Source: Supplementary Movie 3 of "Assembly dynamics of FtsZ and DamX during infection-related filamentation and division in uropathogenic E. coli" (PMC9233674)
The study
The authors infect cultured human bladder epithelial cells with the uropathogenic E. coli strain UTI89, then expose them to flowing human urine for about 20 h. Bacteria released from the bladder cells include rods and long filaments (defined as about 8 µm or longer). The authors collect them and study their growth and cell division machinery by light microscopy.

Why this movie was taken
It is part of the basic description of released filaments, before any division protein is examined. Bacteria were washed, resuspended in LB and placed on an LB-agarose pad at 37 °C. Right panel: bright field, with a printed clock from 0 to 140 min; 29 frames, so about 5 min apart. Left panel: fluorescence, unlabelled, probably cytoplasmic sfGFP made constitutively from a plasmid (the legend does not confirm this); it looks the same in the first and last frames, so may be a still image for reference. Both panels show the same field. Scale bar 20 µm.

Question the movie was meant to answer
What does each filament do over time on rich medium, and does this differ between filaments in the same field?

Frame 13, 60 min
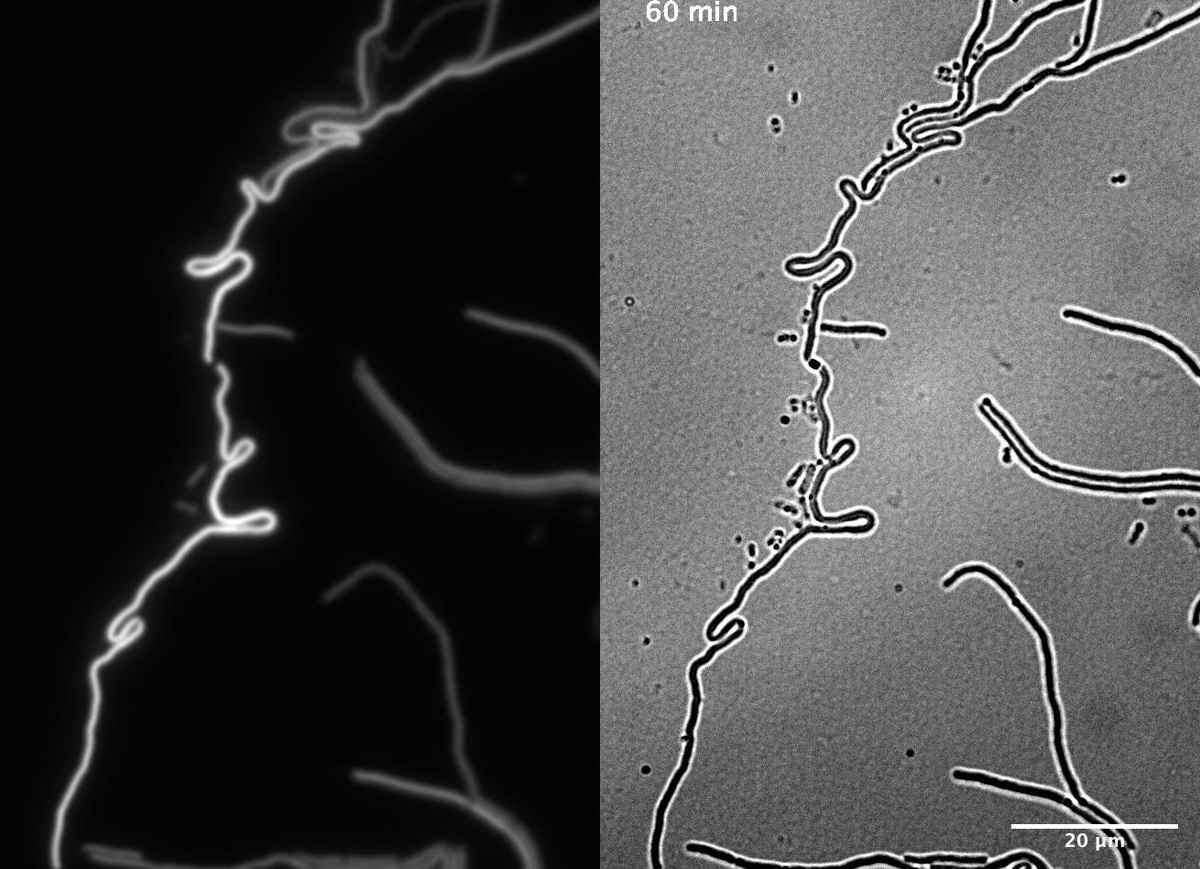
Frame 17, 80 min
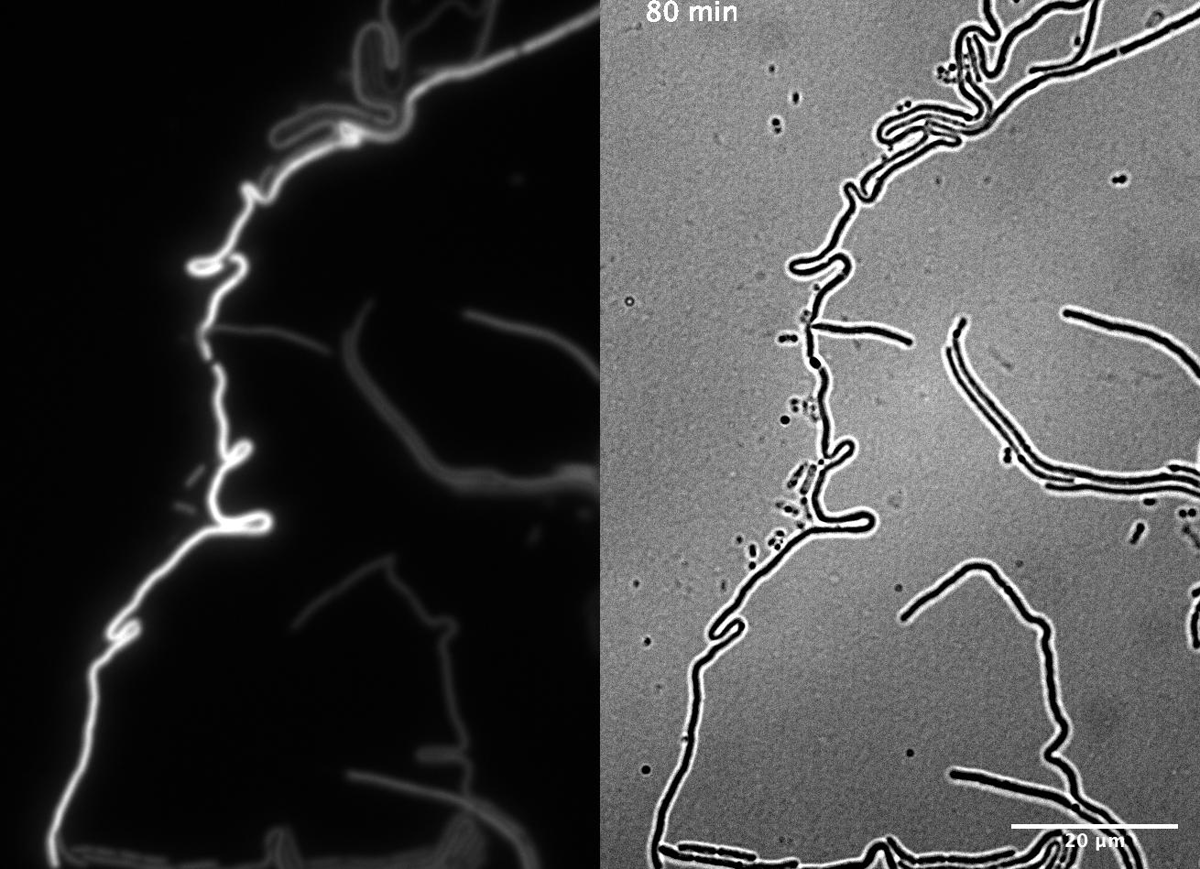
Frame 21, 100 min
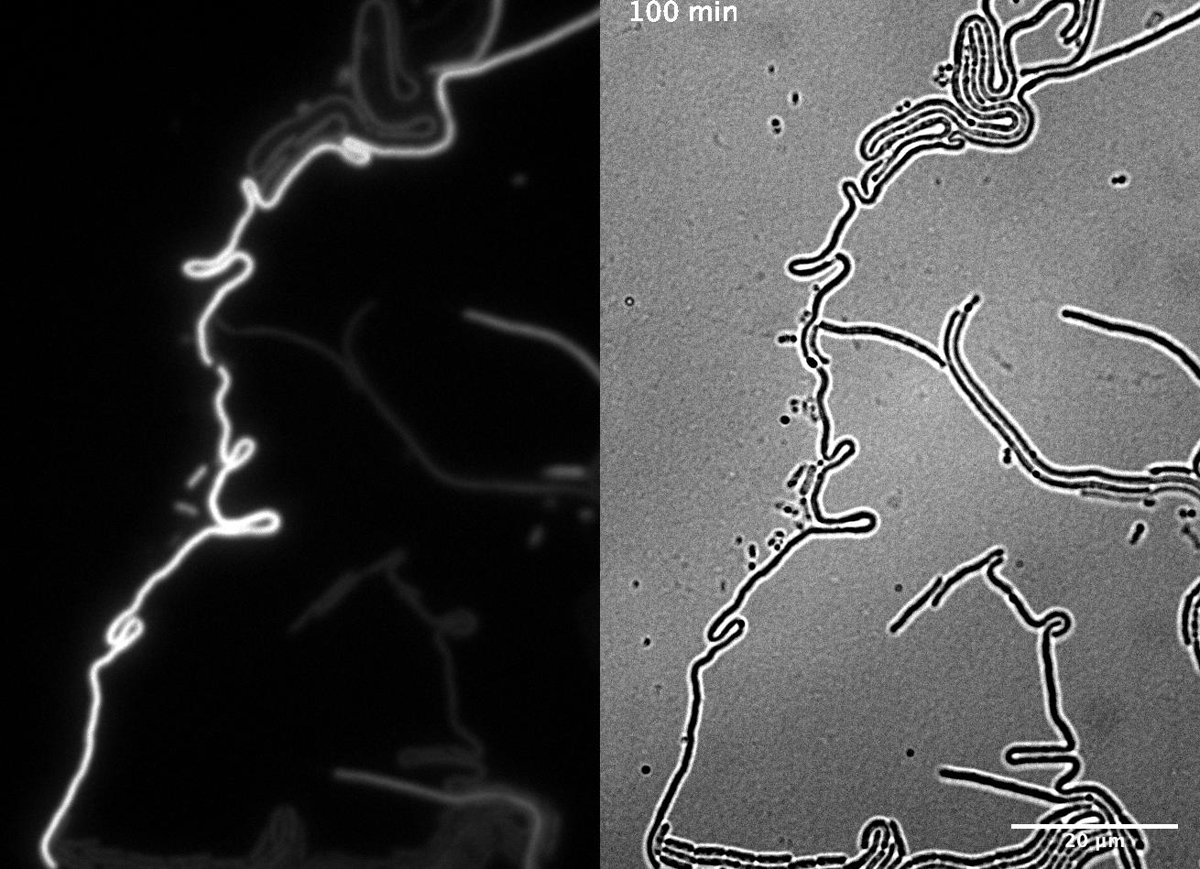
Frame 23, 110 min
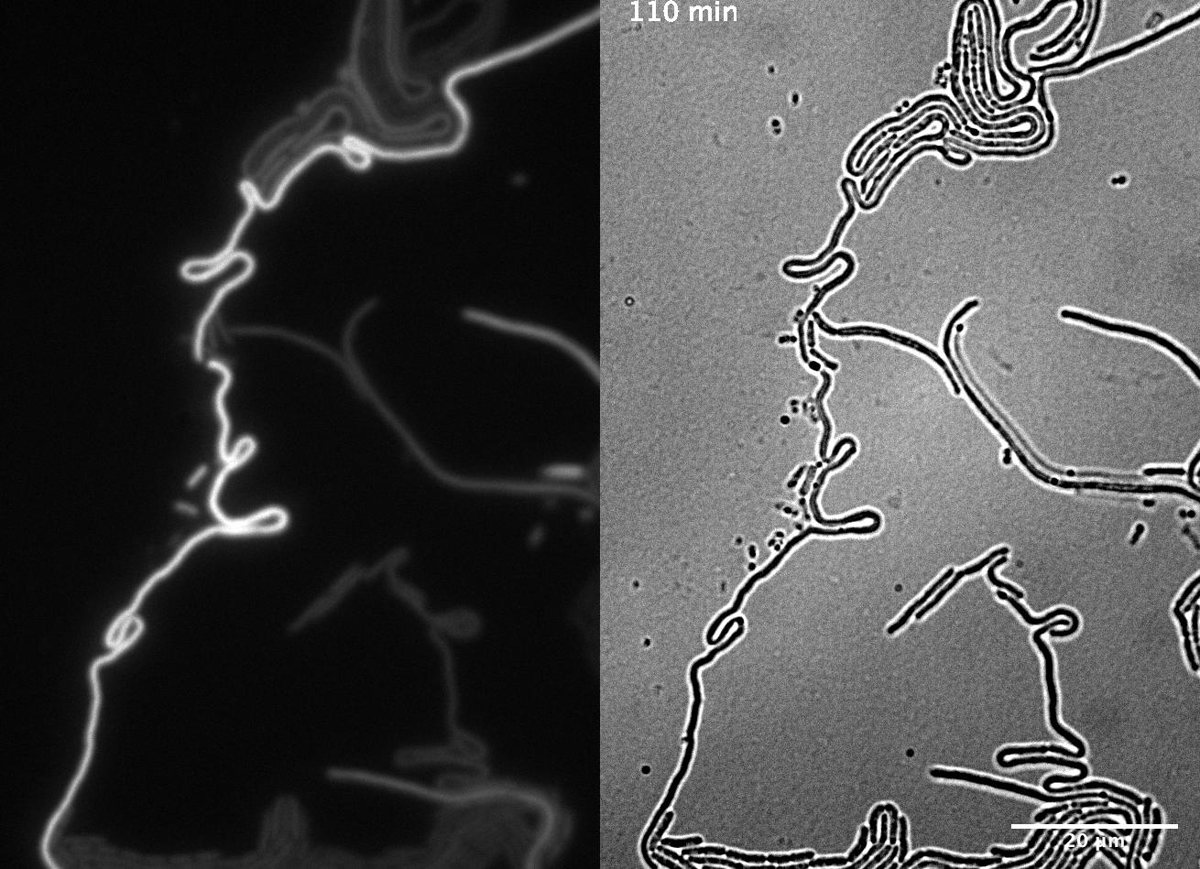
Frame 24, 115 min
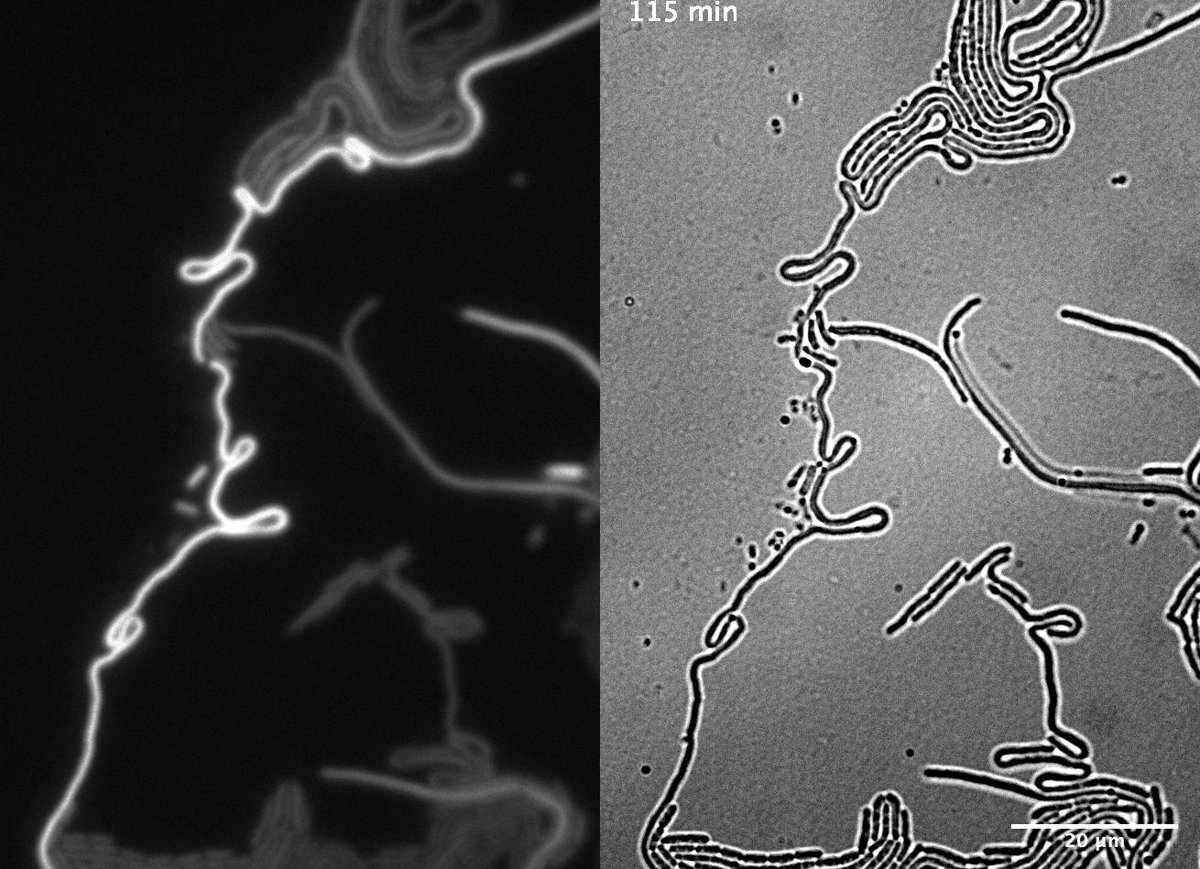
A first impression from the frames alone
Two apparently separate cells stall, shrink and partly recover together, but only one empties. Seen: the halves are separated by a gap from time zero, and the final loss of reporter stops at or near it, so they probably have separate cytoplasms. Yet the notes follow both to a growth plateau near 60 min, thinning with cytoplasmic gaps near 80 min, and partial recovery by about 100 min. Only the upper half empties at 130-135 min. Inference: the shared time course suggests an inherited defect, such as the same damaged mother filament, plasmid burden or old envelope damage, or a shared envelope around separate cytoplasms. The terminal rupture would then be a local event. Healthy neighbours growing in contact argue against a general medium cause.

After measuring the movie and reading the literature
Filament halves stall and shrink together before one empties
In the one dying chain seen, two halves of a very long bladder-infection bacterium on either side of a dark body stopped growing, abruptly shrank by 4-8% and regrew in nearly the same 5-minute intervals, yet only one half lost its contents by the end of the movie.

Filaments of uropathogenic E. coli leaving bladder cells either divide back into rods or die. The long bright chain here, one chain in one movie, does not divide visibly. Its midway fluorescence gap is occupied in bright field by a small, dense, non-fluorescent body present from the start. The first reader proposed two cells with an inherited defect. The test that would decide this, FRAP or a membrane dye across the gap, cannot be run on this movie, and GFP levels across it are saturated.

The observation holds. Both halves buckle into loops and stop together: growth falls from 7-8% to 1.5% per 5 min at 50-55 min. Between 75 and 80 min both contract abruptly, by 4.4% and 8% in traced length, with dark width falling from 0.79 to 0.73 um. Both regrow by 105-110 min. Thus three of five compared events share an interval. A fourth, the second decline, starts a frame earlier in the upper half, and the fifth, emptying, affects one half. Growth increments correlate at 0.81, above every circular shift, but this test was chosen afterwards, and a simpler lag test was broad.

Some measurements oppose exact synchrony. The upper half shortens slightly for two intervals before the lower, and at 110-115 min they move in opposite directions, where crowding also makes the upper trace poor. The top-right extension does not thin, and its transient gap is faintly present before the contraction.

The contraction is not an optical or field-wide effect as far as two control filaments show. A static bystander and a growing neighbour keep their widths; the neighbour lengthens across the period, although its length in the two frames before the contraction could not be segmented. At 130-135 min upper fluorescence drops from 225 to 110 while the lower stays at about 230.

The simplest account is one physiological unit losing and regaining water, with a barrier to bulk leakage at the dark body. Movie 1 shows that such a gap does not prove two cells, since both arms of a similar filament emptied together. Two separate cells sharing a defect or a local trigger are nearly as likely when taken together. Movie 2 shows no contraction, and none of four movies examined repeats it.

The paper calls the object one non-viable filament and reports lysis of long filaments (Fig. 1). Growth arrest with shrinkage follows LL-37, and recoverable shrinkage of about 7% follows osmotic shock. This is a single new case of known physiology.

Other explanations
1) Two separate cytoplasms with the same inherited defect (first reader; about 25%). For: gap from time zero, one-sided emptying, small timing offsets. Against: the abrupt contraction in the same 5 min interval would need coincidence or a trigger; n=1.
2) Two cytoplasms and a local external trigger along the chain, such as lysis products, toxin or phage (about 20%). For: the chain lies in debris and touches colonies, and offsets are natural. Against: 2 of 2 control filaments keep their width, though neither lies along the whole chain. Not excluded.
3) Field-wide medium or temperature change acting on an unusually sensitive chain (about 6%). Against: controls.
4) Focus, drift or display artefact (about 3%). Against: contour length and width change, while controls and debris do not.
5) Mechanical coupling only (about 1%). Against: both halves shorten and thin along most of their length.

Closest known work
Nearest opened: PMC5509375 (passages): LL-37 on single E. coli halts growth with abrupt or moderate length shrinkage at outer-membrane permeabilisation and further shrinkage at inner-membrane permeabilisation. Same: stall and shrinkage. Differs: added peptide, no paired halves.
PMC8372035 (passages): control E. coli given 500 mM sorbitol shrink about 7%, recover and do not lyse; cephalexin filaments bulge and lyse. Same: size and reversibility of the contraction. Differs: imposed shock.
PMC9233674 (passages and figures, source): lysis of long filaments; no contraction or halves in what was read.
Title and opening only: PMC3869158, PMC4981707, PMC11612287. Searches: checks.
Left as new: one unprovoked, partly reversible contraction on both sides of an internal boundary, followed by one-sided emptying.

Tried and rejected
Focus and drift (controls). Field-wide change (neighbour keeps growing). Failed or uninformative: GFP ratio across the gap (saturated); gap depth by row maximum (window included flanks); short-rod tracking; growing-neighbour length in frames 1-10 and 15-16; loop-tip positions, which changed only 0-2 px at the contraction. Movie 2 as a repeat: negative. First synchrony test: broad over lags 0-2.

